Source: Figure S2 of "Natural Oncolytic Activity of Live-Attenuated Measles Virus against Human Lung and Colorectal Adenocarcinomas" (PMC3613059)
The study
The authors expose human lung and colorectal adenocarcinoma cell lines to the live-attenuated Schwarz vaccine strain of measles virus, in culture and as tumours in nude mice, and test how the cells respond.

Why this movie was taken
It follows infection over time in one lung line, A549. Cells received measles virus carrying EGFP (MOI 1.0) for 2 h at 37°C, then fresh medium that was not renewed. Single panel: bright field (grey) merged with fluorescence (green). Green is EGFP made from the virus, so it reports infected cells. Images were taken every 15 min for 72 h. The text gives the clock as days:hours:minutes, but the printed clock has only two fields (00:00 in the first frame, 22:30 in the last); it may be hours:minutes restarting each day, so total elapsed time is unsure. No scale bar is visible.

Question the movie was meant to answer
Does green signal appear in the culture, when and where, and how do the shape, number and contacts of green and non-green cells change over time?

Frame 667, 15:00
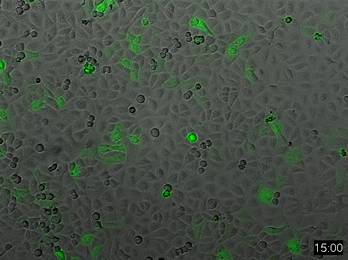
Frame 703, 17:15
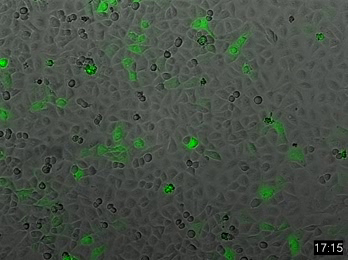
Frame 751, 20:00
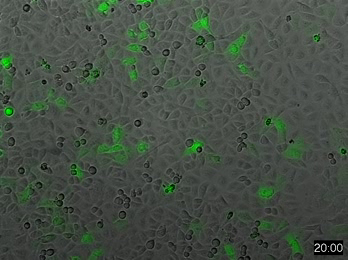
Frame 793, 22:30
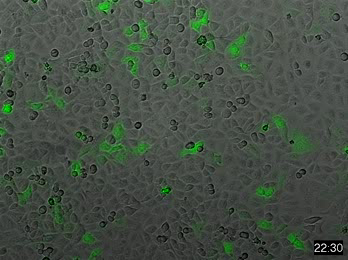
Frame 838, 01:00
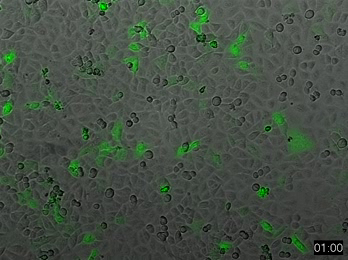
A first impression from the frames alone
Strongly infected cells round into smooth spheres, respread without a visible positive sister, then persist for about a day or more. Frames: the central cell is a smooth sphere at about 12:45-15:00 on day 2 and spread by 16:30. The upper left-edge cell is a smooth bright sphere at 16:15-18:15 and irregular by 20:00. The lower left-edge cell is a sphere at 19:30-20:15 and respreads afterwards. No EGFP-positive sister is seen beside any of them, and all three are still bright and unfragmented at the last frame, although the central one has begun to contract. The notes treated two of these separately and did not follow the third as part of a pattern. Established: normal mitosis here gives pairs, usually within about an hour, and daughters should inherit EGFP. Inference: this could be mitosis that exits without cytokinesis, leaving enlarged, possibly tetraploid, long-lived producer cells. A reversible loss of adhesion that selects for survivors is the alternative.

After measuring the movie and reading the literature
Two infected cells round up, then respread undivided
In a film of measles-infected lung tumour cells, two bright infected cells rounded up for about three hours, stretched without splitting, flattened again as single cells and lasted to the end, but whether they were trying to divide was not tested and other rounded infected cells died.

When an adherent cell divides it rounds up, pinches in two, and both daughters flatten. The question is whether some infected cells round up, fail to divide, and live on.

What cannot be tested comes first. There is no DNA or membrane marker and no uninfected film, so mitosis, tetraploidy and a role for measles remain inference.

The event is seen in 2 of 3 named cells. The central cell rounds at clock 12:45 and spreads again from 15:45. The lower-left cell rounds at 19:30 and is compact until about 23:00. Neither leaves a green sister, and neither loses half its green. The upper-left cell is already round when it enters the frame, so it shows persistence only.

About 1.25 h after rounding, both cells stretch, to aspect ratios of 1.74 and 1.85-2.41, and return to about 1.13, with peanut or bean outlines by eye. That is a plausible time for pinching. A third, dim cell goes from round to two-lobed to one capsule. I put failed cytokinesis at about 50%.

Several results go against it. No deep waist was measured, smaller shape changes occur at other frames, and green-channel eccentricity barely moves. Round neighbours touch both cells as they stretch. Rounding is longer than in most non-green cells, though those tracks are fragmentary. The dim cell's green roughly doubles during rejoining, which simple furrow regression does not predict. My normal-division control had no measurable green when it split; its daughters turned green later, so it is weak evidence that a sister must be green.

The survival claim does not hold as stated. The two cells last 30.75 h and about 23.5 h after respreading, the central one retracting at the end. But of four smooth rounded green cells followed, two later fragment, and an infected cell not seen to round also lasts. Enlargement is not shown: 149-204 px later against 128-168 px before.

The Caco-2 film gives no clean repeat. The source paper's passages and Figure 1 describe small syncytia, death and fast proliferation, not this. Failed cytokinesis and slippage are known in stressed cancer cells (abstracts), and measles is known to slow division in persistent infection. What is left is a possible live example in two or three infected cells, not found in eight searches: worth a DNA marker and an uninfected control, no more.

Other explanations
1) Reversible loss of adhesion or stress with no mitosis, squeezed by neighbours: about 25%. For: rounded 2.75-3.5 h against ring-like non-green tracks of median 0.35 h, 75th percentile 1.06 h, 95th 2.29 h (51 tracks, fragmented, rough guide); touching neighbours. Against: similar timing of elongation in 2 of 2 cells.
2) Mitotic slippage without anaphase: about 15%. For: long rounding, one cell, no measured waist. Against: the elongation.
3) Division with the sister lost, dark or out of focus: about 5%. Against: green not halved. The inheritance control is weak.
4) Fusion with a neighbour or sister re-fusion by viral protein: about 5% as a separate cause. For: the paper reports small syncytia in A549. Against: no clear step up in area.
5) Death rounding: excluded for the two cells by respreading.
6) Saturation or duplicated frames: cannot make the shape change; saturation lowers green totals while round.

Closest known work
Nearest opened for the virus: PMC5658143 (passages read): persistent measles infection slows neuroblastoma cell division through miRNA-124 and CDK6. Same: measles and division. Differs: no failed cytokinesis in the passages, no single-cell films.
PMC4116530 (passages read): Edmonston measles in A549, autophagy, cell death, multinucleated syncytia. Same line and virus family. Differs: no mitosis or single-cell fate in the passages.
Not opened, abstracts only: PMC6721694 (cancer cells become polyploid by slippage, failed cytokinesis or fusion, with fate depending on origin); PMC3006339 (slippage against death in mitotic arrest); PMC6715697 (failed cytokinesis in Toxoplasma-infected cells); PMC5630589 (surviving subset in Sendai/RSV infection); PMC3360651 (RSV matrix protein and A549 cycle arrest).
Left as new: only a possible live example, in 2-3 measles-infected A549 cells, of a general process already known. Not found in 8 searches of titles and abstracts.

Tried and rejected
Ring-template census: 538 tracks, dominated by dead cells and round cells lying over green ones, no rate possible. Compact-blob censuses: 146 and 95 tracks; 60 of the 95 viewed, no further clear bright respreading case, not exhaustive. Upper-left shape tracking failed. Survival from 32 green seeds at frame 700 (30 shown) read by eye only, no rate. Waist measurement did not show a deep furrow in the bright cells. Green conservation failed in the dim cell. My first draft gave persistence as 16-22 h; the clock gives 23.5 h and 30.75 h.

